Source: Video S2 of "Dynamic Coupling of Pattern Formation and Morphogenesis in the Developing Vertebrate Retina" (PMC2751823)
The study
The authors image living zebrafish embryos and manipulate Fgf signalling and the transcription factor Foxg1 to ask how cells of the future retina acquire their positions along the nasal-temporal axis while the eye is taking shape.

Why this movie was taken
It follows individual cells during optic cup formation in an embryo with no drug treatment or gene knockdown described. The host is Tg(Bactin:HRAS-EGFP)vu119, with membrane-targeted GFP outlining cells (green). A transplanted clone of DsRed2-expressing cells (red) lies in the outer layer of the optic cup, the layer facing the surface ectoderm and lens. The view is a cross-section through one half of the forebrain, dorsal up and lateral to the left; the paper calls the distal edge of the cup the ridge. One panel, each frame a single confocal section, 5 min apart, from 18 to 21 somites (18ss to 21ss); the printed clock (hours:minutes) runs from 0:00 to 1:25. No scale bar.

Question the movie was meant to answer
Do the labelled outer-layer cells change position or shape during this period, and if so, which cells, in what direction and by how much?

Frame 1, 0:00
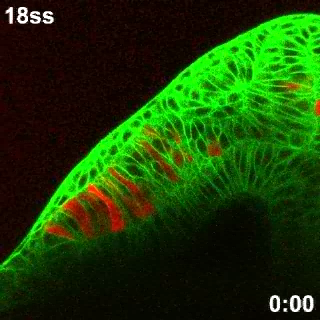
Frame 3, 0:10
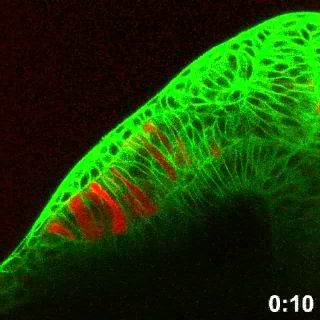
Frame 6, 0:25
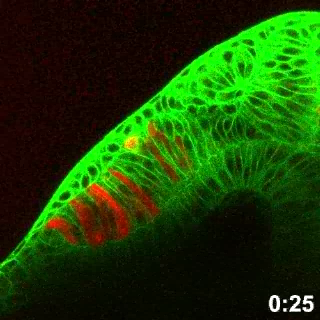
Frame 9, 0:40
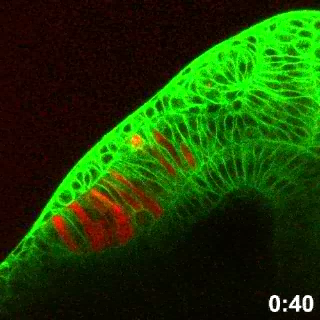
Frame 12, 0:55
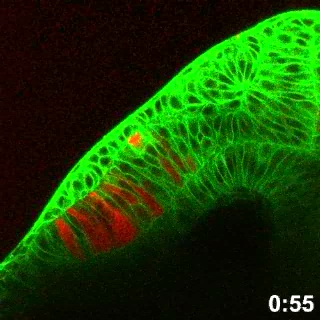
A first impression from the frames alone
Basal ends shift in a graded way that fades within a few cells of the ridge, while order and sheet continuity are kept. Seen: the most distal labelled cell's basal end moves medially along the ectoderm by about two cell widths and its neighbour's by about one, while the third and fourth show no net shift. The distal cell goes from a short wedge leaning toward the ridge to a long column leaning away from it. Tall unlabelled columns occupy the ridge side by 1:25. Inference: local compaction near the ridge, either from cells joining around the rim or from local basal constriction; no entering cell is seen. Established: rim movement of cells into the zebrafish retina is known from other work, so the unexplained part is how steeply the displacement falls off and why the cells farther in absorb none of it.

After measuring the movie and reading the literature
Only the rim-most labelled retinal cell clearly moves
In one forming fish eye, the labelled cell nearest the rim is displaced inward and stretched into a tall column while labelled cells farther in hardly shift, a contrast the source paper already measured in this same movie and explained by cells arriving around the rim.

As the zebrafish optic cup forms, its outer layer becomes the neural retina. The first reader saw the labelled cell nearest the ridge shift its base inward, its neighbour less and the next two not at all, and asked why movement dies away so fast.

What could not be tested comes first. No cell is seen crossing the ridge here, there are no volumes, and no movie blocks rim movement or contraction. Cause is therefore inferred.

The pattern is partly there. Of four labelled cells in one clone, one moves firmly, one doubtfully and two do not. The most distal cell's base moves 17.8 px medially, about 1.4 cell widths. The second moves 5-6 px, under half a width, on an unsteady track, and its outline changes and merges with neighbours. The third and fourth move -1 to -3 px. The distal cell's shift fades with depth to zero, and it swings upright from 66 to 9 degrees. Optical flow falls off similarly but recovers only half the size and rises again farther in.

The best explanation is the authors': cells from the inner layer come around the ridge and displace the nearest residents. Tall unlabelled columns fill the ridge side by the end. Automatic membrane counts there rise from about 2-3 to 4-5 at two depths but not at the shallowest, so this is support, not a count of entering cells. Video S1 shows unlabelled cells at the ridge as the GFP border retreats, by eye. The paper's Figure S4 shows GFP-negative cells rising while GFP-positive numbers stay level, and Figure S6 shows foxd1-positive cells entering. Basal constriction may add a pull. One later study reports constant tissue width and no elongation during folding, which fits the elongation less well. Uniform drift is excluded by the still cells.

The finding is in the source paper. Figure 3C colours this same cell blue: one to six cell diameters from the ridge, 22 to 41 um tall; a white cell farther in is 'barely displaced laterally and elongates only slightly'. The Discussion weighs pushing against pulling. Figures 4 and 5 alter the entry of temporal cells without tracking residents.

The 'unexplained' part weakens on inspection: inner cells do change, by elongating, and the fourth cell's deep part shifts about 7 px. What is left is a depth profile for one cell and weak values for its neighbours. A rule about distance would need volumetric tracking of every cell.

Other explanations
1. Basal constriction or compaction of resident cells, pulling. For: basal area falls about 45% during cup formation, mainly 15-21 somites (PMC5380436); the interface dips here. Against as sole cause: it does not add the new cells of Figure S4. Untested here; the paper leaves push versus pull open. About 15% as main cause; likely to contribute.
2. Change of section or tilt into the plane. For: B changes outline; single sections. Against for A: smooth path over 18 of 18 frames, and the authors based A's outline and length on z-stack projections. About 3% for A; perhaps 30% for B's value.
3. Uniform sliding or stage drift. Excluded as sole cause: C and D move -1 to -3 px while A moves up to +18.
4. Local division of ridge cells. Rounded cells are seen in Video S1; Figure S4 shows GFP-positive numbers constant. About 2%.

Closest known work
PMC2751823 (source, opened): nearest. Same movie, same cell, same near/far contrast, elongation and explanation. Left as new: only shifts for cells B-D and the depth profile of cell A.
PMC5380436 Sidhaye and Norden 2017 (opened at passages): active collective rim migration plus basal shrinkage, influx suggested to add compaction; the passages read give no displacement versus rank.
PMC4337729 Heermann 2015 (opened at passages): epithelial flow round the rim with less basal space per cell.
PMC5110244 Nicolas-Perez 2016 (opened at passages): basal feet narrow and basal length is constant. This goes partly against the reading: it reports constant tissue width and no cell elongation during folding, from 17 hpf.
Kwan et al. 2012: seen only as cited; not found in searches.

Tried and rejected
First kymographs averaged over the wrong axis, replaced. Video S1 border detection gave no usable trace although the border visibly moves. Optical flow in Video S1 at 10-min steps moved ridge points opposite to the visible border and was discarded. Automatic length of A is unusable after frame 10. Membrane counting at the ridge was inconsistent across depths, so no count of entering cells is claimed. No pixel size is given; pixels and cell widths are used.

